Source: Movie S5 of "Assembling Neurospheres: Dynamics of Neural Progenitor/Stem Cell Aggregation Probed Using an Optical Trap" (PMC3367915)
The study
The authors grow neural progenitor/stem cells from adult Sprague-Dawley rat hippocampus as neurospheres (floating balls of cells), break some into single cells or smaller spheres, and use a focused 1064 nm laser (optical tweezers) to bring cells or spheres near one another. They film contacts between them to measure their timing, distances and forces.

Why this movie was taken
It is the case of two neurospheres, alongside movies of cell with cell and cell with neurosphere. The text says the trap is used to bring the two neurospheres close together. No drug treatment is stated for this movie. It is a single-panel, greyscale transmitted-light view with no fluorescent marker, taken by a CCD camera through the 100x trapping objective. The printed clock runs from 0.00 to 52.64 s, about 0.16 s per frame. Scale bar 10 µm. What the clock's zero marks is not stated, nor whether the stage or field is moved during filming.

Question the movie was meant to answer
What, if anything, happens to two neurospheres and their surfaces when they are placed close together, and over what time?

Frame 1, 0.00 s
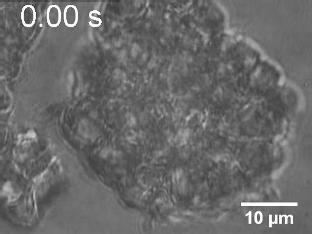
Two neurospheres, balls of adult rat hippocampal progenitor/stem cells, face each other across a narrow strip of medium. In such spheres, cadherins and other adhesion molecules generally hold the cells together, and cortical actin under each membrane sets surface tension and can push out blebs, filopodia or broader processes. Surface cells therefore both hold the sphere together and meet whatever lies outside; floating neurospheres are known to fuse when they touch. With the trap bringing the spheres close, the experiment asks whether those surface cells reach across and attach, and whether that takes seconds or longer.

At clock zero the spheres are still separate in this focal plane. The larger is about 43 µm across and densely packed, its rim scalloped where individual surface cells bulge outward. Only part of its neighbour is in view, with a ragged, refractile cluster at its lower end that may be loosely attached or damaged cells. Medium a few micrometres wide separates the two surfaces. The larger sphere's facing cells keep smooth outlines, with no clear process reaching into the gap. A faint dark smudge beside them has no membrane edge, so it is more likely optical shading than a protrusion. Thin contacts above or below focus would be missed.

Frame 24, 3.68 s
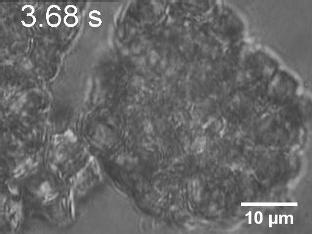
The neighbour sphere is carried across the gap, and its ragged lower cells come up against the larger sphere. Over the first 2 s it closes about 3 µm while the larger sphere shifts by only about 1 µm. More than 1 µm/s is far too fast for cell crawling, so outside transport is likely: trap, flow, or a stage carrying one sphere while the other is held back. By about 2.4 s the foremost cell's edge lies along the larger sphere's flank. Both then shift together before nearly stopping by 3 s, as if one pushes the other, although a moving field could look similar. The approach slows after touching but does not stop: the larger sphere comes a further 0.7 µm or so onto the refractile cells by 3.68 s.

The cluster moves as one with its sphere, so its cells are better attached than "loosely" suggested. Those cells probably bear the contact, and cadherins could begin to engage, but proximity alone does not show adhesion. Farther up, medium still separates the spheres. The dark smudge in the gap stays fixed in the view while both spheres move, so it is an optical mark and not a cell process.

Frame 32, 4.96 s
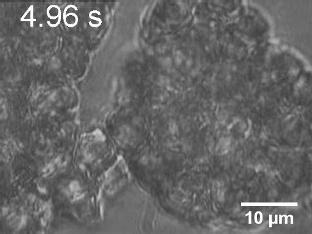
The two neurospheres now travel together without pulling apart or visibly reshaping at their contact. Most of a roughly 5 µm displacement falls between about 3.84 and 4.48 s, then both nearly stop. At that speed, by my estimate, Stokes drag on the larger sphere would be only a few piconewtons, rather more close to the coverslip. That is within a trap's usual reach, so pushing through the contact cannot be excluded, but stage movement or flow carrying both would look the same. Staying together is not yet evidence of adhesion.

Within this shared movement the spheres still close by about 0.7 µm, at a slowing rate. The neighbour's foremost refractile cell keeps its pointed outline against the flank, so its cortex shows no obvious flattening or spreading, while medium remains between the spheres higher up. Early contact is therefore mostly the two surfaces settling against or past each other.

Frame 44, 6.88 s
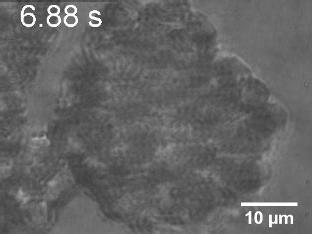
The two neurospheres still move together, and their surface cells show no clear shape response to one another. After almost holding still until about 5.6 s, both shift toward the neighbour's side, roughly 3 µm by 6.56 s, then about 7 µm more in the final 0.3 s. The pair is not quite rigid: by 6.56 s the larger sphere has come another 0.6 µm or so closer to the refractile cells, more slowly than before. The foremost refractile cell keeps its pointed outline against the larger sphere's flank until the fast step blurs it. Medium still separates the surfaces higher up.

At over 20 µm/s, the final shared step is passive transport, probably by stage movement or flow. The slow closing is separate from it; residual push, settling or growing adhesion could each draw the spheres on. Cortical actin and cadherins could be engaging at the contact, but nothing here tests adhesion, because no force pulls the spheres apart.

The larger sphere's far side, now in view, has intact, rounded surface cells and no obvious protrusions.

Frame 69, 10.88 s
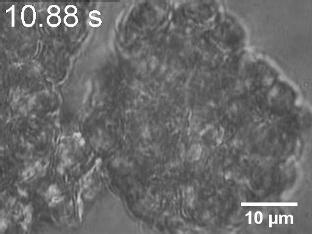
The two neurospheres ride out a large back-and-forth movement side by side, with no sign that their surface cells have been pulled apart. The pair sweeps about 37 µm toward the neighbour's side by 8.96 s, carrying the contact out of view. It is back about 64 µm the other way by 9.60 s, pauses, then shifts again. At up to roughly 100 µm/s this is transport, most likely stage movement. If the medium travels with the spheres, their contact feels little load, so staying together is compatible with adhesion but does not demonstrate it.

The neighbour proves to be a substantial sphere itself, extending at least 34 µm behind the contact. Once both are sharp again, the larger sphere lies about 0.9 µm closer to the neighbour's refractile cells than before the sweep and has turned by about 1° relative to it. It is therefore settling or rolling onto the contact. The refractile cells keep their shape while the larger sphere's flank covers slightly more of them, which could mean overlap in depth as much as compression. Medium persists higher up. Cadherin bonds may be forming, but no spreading or bridging process shows after about 8 s beside each other.

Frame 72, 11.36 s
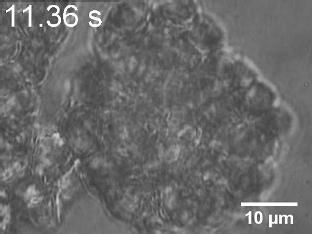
The two neurospheres are carried together again, and neither their contact nor their surfaces change visibly. Features on both spheres shift about 3.7 to 3.9 µm toward the neighbour's side. Most of this happens after 11.04 s, at roughly 10 µm/s, so it is passive transport, probably by the stage, and not cell crawling. Their spacing stays the same to within a few tenths of a micrometre. The neighbour's foremost refractile cells keep their pointed outline beside the larger sphere's flank, and medium still separates the surfaces higher up.

A rounded cell on the larger sphere's far side is not a new bleb: its edge was already visible at 10.88 s, and the shift brings the rest into view.

Cadherins may be binding at the contact, and cortical tension is probably keeping the surface cells rounded, but no spreading or bridging process is visible. Half a second is short for actin-driven reshaping, and because both spheres move together, adhesion remains untested.

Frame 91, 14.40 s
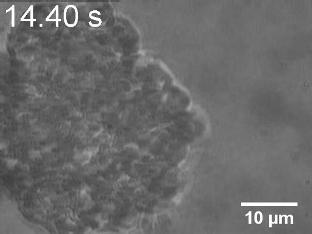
The two neurospheres stay side by side for another 2.5 s without their surface cells visibly spreading or bridging. Up to 13.92 s both drift about 2 to 2.5 µm toward the neighbour's side, in small steps with pauses. The neighbour's pointed refractile cell keeps its place against the larger sphere's flank to within a few tenths of a micrometre, and medium still fills the gap higher up. A last shift of about 13 µm in under 0.5 s then carries the contact out of view. The larger sphere's free rim keeps its scalloped outline, so the movement is passive transport, probably by the stage, and not the sphere deforming.

By 13.92 s the cells have been beside each other for about 11.5 s. In other cells, the first cadherin bonds can form within seconds, while actin-driven widening of a contact usually takes minutes. Weak early adhesion is therefore possible but would be invisible here, and no separating pull has tested it.

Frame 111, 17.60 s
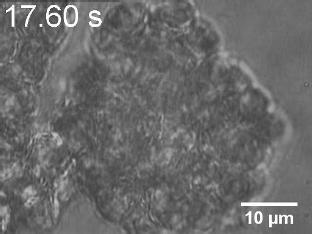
The two neurospheres stay beside each other, about 15 s after the neighbour came alongside, and the larger one is slowly turning onto the contact. Both are carried about 37 µm toward the larger sphere's side by 16.00 s, pause for about 0.5 s, then return about 21 µm. Such fast, reversing movement without deformation again fits stage transport, so it does not test adhesion. Between the clear views on either side of it, the larger sphere turns about 1° relative to the neighbour, and its lower flank comes about 0.7 µm closer to the refractile cells. A notch on its far rim hardly changes its distance, as expected if the sphere turns as well as shifts. Residual push, settling or adhesion at the lower contact could drive this; its surface cells keep their outlines, so it is body movement and not spreading.

During the pause, a fine straight line runs from the refractile cells onto the larger sphere's flank. A similar line was visible at about 9.8 s, so it is not new growth. It could be a thin process or just the edge between abutting cells. Medium still separates the spheres higher up. Early cadherin bonds are possible at the contact, but no actin-driven spreading shows.

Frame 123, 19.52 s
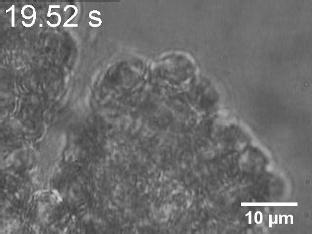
The two neurospheres stay in register for another 1.9 s, and their surface cells do not visibly reshape or spread onto each other. They hold almost still until 18.88 s, then move together by about 10 µm along the line of the gap by 19.52 s. The neighbour's foremost refractile cell and a notch on the larger sphere's far rim shift equally, to within a few tenths of a micrometre, so the surfaces do not measurably slide past each other. That fits an adhesive contact, but stage transport would give the same result without shear load.

The upper end of the larger sphere is now fully in view. Its two dome-shaped surface cells keep smooth, rounded outlines, probably under cortical tension, with no blebs or processes directed at the neighbour. Roughly 3 µm of medium still separates the spheres there. Just below, a diffuse dark band seems to cross the gap. It lies where the fixed smudge sat in earlier views, now that the move has brought the channel under it, so it is optical shading and not a cellular bridge.

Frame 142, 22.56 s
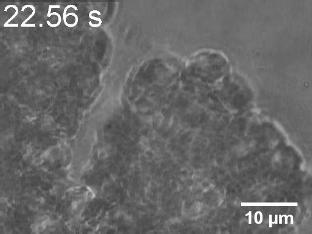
The two neurospheres remain close neighbours with open medium between most of their facing surfaces, and no cell process bridges the channel. Both are carried about 6 µm toward the larger one's side, slowly at first and then nearly 3 µm in the last half second, which again suggests stage transport. As the channel moves out from under the fixed smudge, the apparent dark band across it goes, although neither surface is drawn out or recoils. It was never a contact.

The larger sphere's domes stay round, and the channel beside them keeps roughly its width of 4 µm. Lower down, the larger sphere still creeps about 0.4 µm closer to the refractile cells and turns by a little under 1° relative to the neighbour. Its body therefore keeps settling or rolling onto that contact while the upper surfaces stay apart. After about 20 s beside each other, any adhesion is probably confined to the refractile cells' contact, where no spreading is visible.

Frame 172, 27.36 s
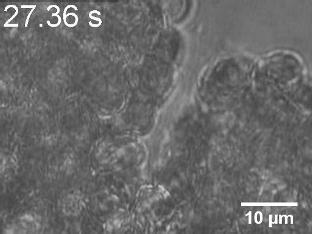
The neurospheres remain separate along most of their facing surfaces after about 25 s side by side, and their surface cells still keep their shapes. The pair is carried about 4 µm toward the neighbour's side by 24.16 s, then about 17 µm back by 24.96 s, with no lasting change in spacing at the upper end. This again fits stage transport.

They then hold almost still for 2.4 s, a better test of slow activity. Beside the dome the channel stays about 4 to 5 µm wide and its edges shift by no more than about 0.2 µm. Over the same pause, however, the larger sphere turns about 1° while the neighbour hardly turns, and its lower part moves about 0.3 to 0.4 µm toward the refractile cells. With no shared transport to confuse it, this is real movement between the spheres, probably a slow roll about the contact. The refractile cell keeps its pointed tip, so any actin-driven spreading or zippering is below what this view resolves.

Sharper focus shows a rounded, granular cell about 9 µm across on the neighbour, just above the refractile cells. Its smooth, unbroken edge suggests an intact cortex under tension, with no process reaching across. Early cadherin bonding remains possible only farther down, where the surfaces meet.

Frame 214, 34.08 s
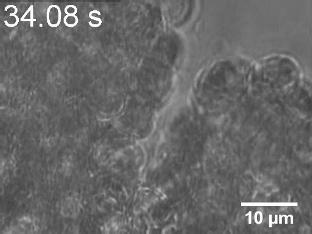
The two neurospheres go on closing slowly, and the narrowing now reaches their upper surfaces. The channel of medium narrows gradually through the interval, with no clear starting moment, losing roughly 0.4 to 0.5 µm beside the dome and about 0.6 µm lower down. A small shared drift accompanies this, probably stage or flow, but the larger sphere shifts further than the neighbour and turns slightly more than it, by about 0.5°.

The larger sphere's domes and its dark flank below them approach together with their outlines kept, so the sphere is shifting and turning bodily rather than its surface cells spreading. At about 0.1 µm/s, this continues the slowing approach that followed the first touch. Trap pull, residual flow, settling or adhesion at the lower contact could each be responsible. Zippering by cadherins would carry the closed end of the channel upward, and that is not clearly visible. The neighbour's rounded cell still faces medium, and no process crosses.

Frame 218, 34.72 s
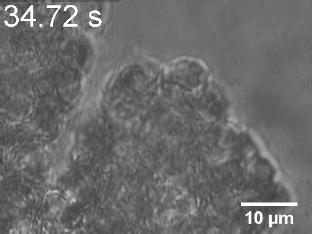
The two neurospheres are carried together again, and their spacing does not measurably change. Both shift about 16 µm toward the neighbour's side, slowly at first, then at up to roughly 45 µm/s after 34.40 s, which again fits stage transport. The larger sphere's domes and the neighbour's edge travel equally to within about 0.1 µm, so the slow closing adds too little to see in 0.6 s and the fast transport neither pulls the spheres apart nor presses them together.

Medium still separates the domes from the neighbour. Farther down, the channel looks hazier and the neighbour's rounded cell loses its crisp edge, more likely through defocus than through membranes joining in half a second. The domes stay round, and the larger sphere's far flank returns to view with an intact, scalloped rim, so its surface cells seem to be holding their cortical shape. No process crosses, and any cadherin adhesion lower down remains untested.

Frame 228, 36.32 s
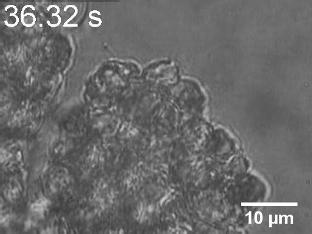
The neurospheres hold still until 35.20 s. A different depth of both then comes into focus, so the new outlines show other parts of their surfaces and not cells that reshaped. From 35.52 s, the larger sphere shows more rounded, individually bounded cells along its rim, probably kept dome-shaped by cortical tension. Both spheres also shift by 2 to 3 µm toward the neighbour's side, then about 1 µm more by 36.32 s, again consistent with stage transport.

Within this new plane the larger sphere begins to swing its upper dome toward the neighbour, by about 0.3 µm at 36.00 s and 0.5 to 0.7 µm at 36.32 s. It now turns in the opposite sense to its earlier slow roll. The reversal follows the refocusing, and the same objective forms the trap, so moving the trap through the spheres is one possible cause. About 5 µm of medium still lies beside the neighbour's rounded cell, whose smooth edge has returned; the earlier haze there was defocus.

Near the larger sphere's dome, a tiny dot moves with the sphere, and by 36.32 s a thin line about 2 µm long links them. This could be a filopodium or retraction fibre, or attached debris. It appears with refocusing, so growth is not shown, and it does not reach the neighbour.

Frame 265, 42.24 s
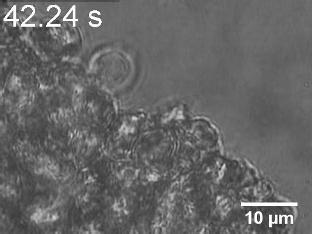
The two neurospheres close the gap bodily until their upper surface cells meet, with the larger one swinging about the lower contact. Between 36.32 and 39.36 s it turns about 8 to 9° toward the neighbour, which turns only 1 to 2° the other way. Their upper surfaces approach by about 5 µm, at up to roughly 2 µm/s, while the cells near the lower contact come only about 1 µm closer. The channel closes from that hinge upward to a sliver and disappears. From then on the spacing holds to within about 0.5 µm while the pair drifts roughly 11 µm, so the swing seems to stop where cell bodies resist compression.

This is much faster than cells usually crawl or spread, and the neighbour keeps its form, including a smooth round surface cell. The turn began just after refocusing, so displaced trap pull or local flow is a likely cause. In a companion movie of this study a neurosphere could not be moved by the trap, however, and rapid adhesive zippering from the hinge cannot be excluded. A pivot that stays in place fits attachment there, but could also be friction.

The dot and thread travel with the larger sphere into the closing gap, then can no longer be followed, so a filopodial pull is unproven. A notch still marks the outer junction. Cadherins can now engage over more membrane, but overlap in depth hides the interface, so neither adhesion nor fusion is established.

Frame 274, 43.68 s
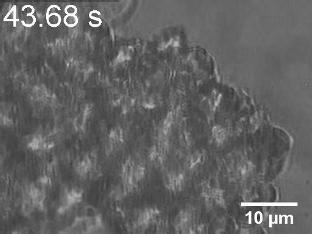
The two neurospheres now behave as one mass, keeping their arrangement through another abrupt move about 4 s after their upper surface cells met. They hold nearly still until 43.20 s, with the junction notch and nearby rounded cells unchanged. Both are then carried roughly 12 to 13 µm within 0.5 s. The notch, the refractile surface cells and bright patches deep in the mass shift equally to within about 0.5 µm, so no separation or sliding shows. At more than 25 µm/s this fits stage transport, which would barely load the junction, so it still does not test adhesion.

The large dome on the free rim is not a new bleb: its edge was already just in view, and the move reveals the rest. Its smooth outline suggests a cortex under tension. Early cadherin bonds may be accumulating, but the notch has not filled in, and the softened interior reflects motion blur, perhaps with slight defocus. It is not evidence that the spheres have fused.

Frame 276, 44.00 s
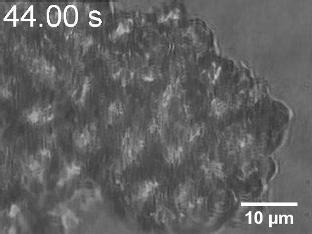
The joined neurospheres keep their internal arrangement as they are carried another 5 µm along the line of their junction in 0.32 s, with no separation or sliding. Bright patches deep in the mass and the large dome on the free rim all shift equally to within about 0.5 µm. The speed roughly doubles, from about 10 to 20 µm/s, which again fits stage transport and puts little load on any adhesion.

The move reveals more of the far end, where hazy, refractile cells lie beside a pale indentation that looks like medium. They could be the neighbour's ragged cluster from the start, and the indentation could be the other end of the junction, but defocus leaves both identifications uncertain. If they are right, the spheres still keep partly separate outlines, as expected if early cadherin bonds have not yet led to actin-driven compaction. The smaller rounded cell below the large dome was already partly visible, so it is not a new bleb.

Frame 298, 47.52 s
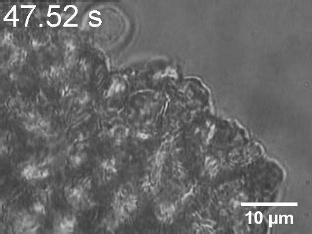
The two neurospheres stay pressed together without yet rounding up into one body, about 8 s after their upper surface cells met. By 45.12 s they are carried about 22 µm along their junction, which exposes a medium-filled V-shaped cleft between them. This confirms that the pale indentation was the junction's other end. They are back near their starting position by 46.40 s, arrangement preserved to about 1 µm, then go about 10 µm beyond it. A notch persists at the upper end too, beside a smooth, round cell about 8 µm across, probably the neighbour's rounded surface cell seen earlier.

A small body across open medium from the pair keeps pace with their return, within blur, strengthening the case for stage transport and little load on the junction. Cadherins could be binding between the two ends, but overlap in depth hides that interface. Filling the clefts would need actin-driven compaction, usually minutes to hours in other aggregates, so fusion is not shown.

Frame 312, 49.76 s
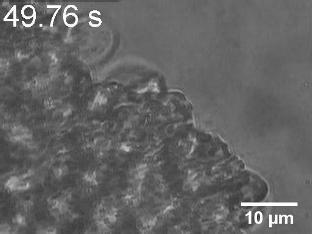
The neurospheres stay pressed together about 10 s after their upper surfaces met, but this interval mostly reveals a different depth of the pair and no new joining. Their cells nearly hold position, drifting about 1 µm, until 48.96 s. By 49.44 s the focal plane has changed, and by 49.76 s the pair is carried about 3 µm more, with rim cells, refractile cells and deeper patches moving alike to within about 1 µm. That again fits stage transport.

A short, sharp line and a curved cell edge inside the mass fade within half a second as focus shifts, so this is probably defocus and not membranes fusing. Beside the round cell at the upper notch, a blurred dome stands about 2 µm taller. A bleb can swell this fast when membrane detaches from cortical actin, but an out-of-focus surface cell tilting or coming into view is likelier. The notch stays open, so actin-driven compaction remains unseen and any cadherin adhesion untested.

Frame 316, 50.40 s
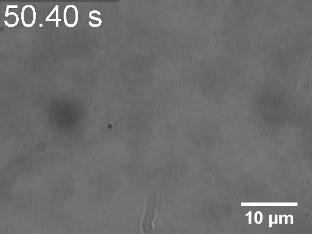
The two neurospheres leave the field together. The last clear view shows no sign that they have separated or changed shape. By 50.08 s they have moved about 16 µm toward the neighbour's side. The blurred dome, refractile rim cell and protruding cell at the free end keep their spacing to within about 1 µm. The dome is no taller, so it does not behave like a still-swelling bleb. The pair then moves at roughly 60 µm/s or more and is gone by 50.40 s. This fits stage transport, which would put little load on any cadherin bonds.

No cell or drawn-out process is left behind. The small dot, soft dark patches and wavy lines that remain stay fixed while the spheres pass, so they are optical marks and not membrane tethers. One of the patches sits where the smudge and dark band crossed the gap earlier, which confirms that neither was a cell process. With the junction out of view, adhesion and fusion remain untested.

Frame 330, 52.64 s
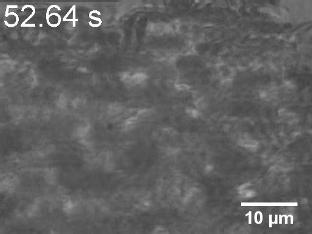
The two neurospheres probably return still pressed together, about 13 s after their upper surface cells met, with no visible sign of separation. The field stays empty until 50.72 s. At 51.20 s a packed mass has entered, its rim bearing a smooth round cell about 8 µm across beside a blurred dome, the same landmarks as before. The dome is no taller, so it is unlikely to be a growing bleb.

The mass moves about 35 µm by 52.32 s, then about 5 to 6 µm back. Bright patches inside keep their spacing to within about 1 µm, which again fits stage transport with little load on adhesions. The texture sharpens at the turnaround and softens as movement resumes, so blur explains those changes.

Pale indentations persist along the rim, although none here is clearly the junction. The movie therefore shows approach and sustained contact within seconds. Cadherin bonds may be forming, but adhesive strength, actin-driven compaction and fusion remain undemonstrated.

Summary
Neurospheres are balls of progenitor/stem cells, generally held together by cadherins and other adhesion molecules. Surface cells balance adhesion against cortical actin tension, which probably keeps them domed here.

At 0.00 s, medium separates the two spheres in this focal plane. The neighbour is carried in faster than cells crawl, and its ragged refractile cells lie against the larger sphere by about 2.4 s. The pair then rides through repeated moves, probably of the stage, while a channel of medium persists farther up. During this time the larger sphere keeps creeping onto the refractile cells, ever more slowly, about 4 µm by 18.7 s and nearly 6 µm by 35 s, turning by a few degrees as it does. From about 35.5 s, just after refocusing, its turn reverses. By 39.36 s it has swung about 9° around the lower contact, bringing the upper surfaces about 5 µm closer until they meet. The spheres then keep their arrangement through further moves and turn together as one body, with clefts still open at the junction's ends at 47.52 s. They leave the field by 50.40 s and probably return together by the end. No spreading or rounding into one body is visible.

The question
The movie answers this partly. Two neurospheres placed close together come into broad contact and stay there: first locally by about 2.4 s, then along their upper surfaces by about 39.4 s, for at least 10 s. Frames at 11.36 and 27.36 s show local contact with the channel open; those from 36.32 to 42.24 s show it close, and 43.68 s shows the joined mass. Surface cells change little, and no process clearly bridges the gap; a dark smudge that seems to cross it early on is an optical mark. The cause of the approach is unresolved, because trap pull, flow, settling and adhesion could all contribute. Adhesion strength and fusion are not shown: no separating pull is visible, overlap in depth hides the interface, and the 52.64 s frame does not show the junction.

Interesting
1. The larger sphere closes the channel like a hinge: the upper surfaces approach by about 5 µm while the lower contact closes by only about 1 µm. Before this it rolled slowly the other way; afterwards the two spheres turn together, about 1.6 to 1.8° between 44.32 and 49.76 s, with little slip. This fits a lower contact that holds and a junction that couples the spheres, but friction and close packing could do the same. The swing starts just after refocusing of the objective that also forms the trap, and a companion movie's sphere could not be moved by the trap. Confidence in the hinge is high, in a cellular cause low. Repeating this with the trap off and a recorded stage and focus position, with and without calcium chelation, would test it.

2. A dot and a thread about 2 µm long appear at the larger sphere's dome near 36.32 s, as the swing begins, and travel with that sphere. They could be a filopodium, a retraction fibre or debris. Confidence is low, because they appear with refocusing. Membrane and actin labelling with fast z-stacks, plus actin inhibition, could distinguish these.

3. The ragged refractile cells touch first and keep their shape while the larger sphere's flank advances several micrometres over them. The flank may slide above or below them, be dented by them, or be drawn on by adhesion. Confidence is high for the advance but low for its cause, since shared transport barely loads the contact. Fast z-stacks, a viability dye and calibrated pulling on ragged and smooth surfaces would test this.

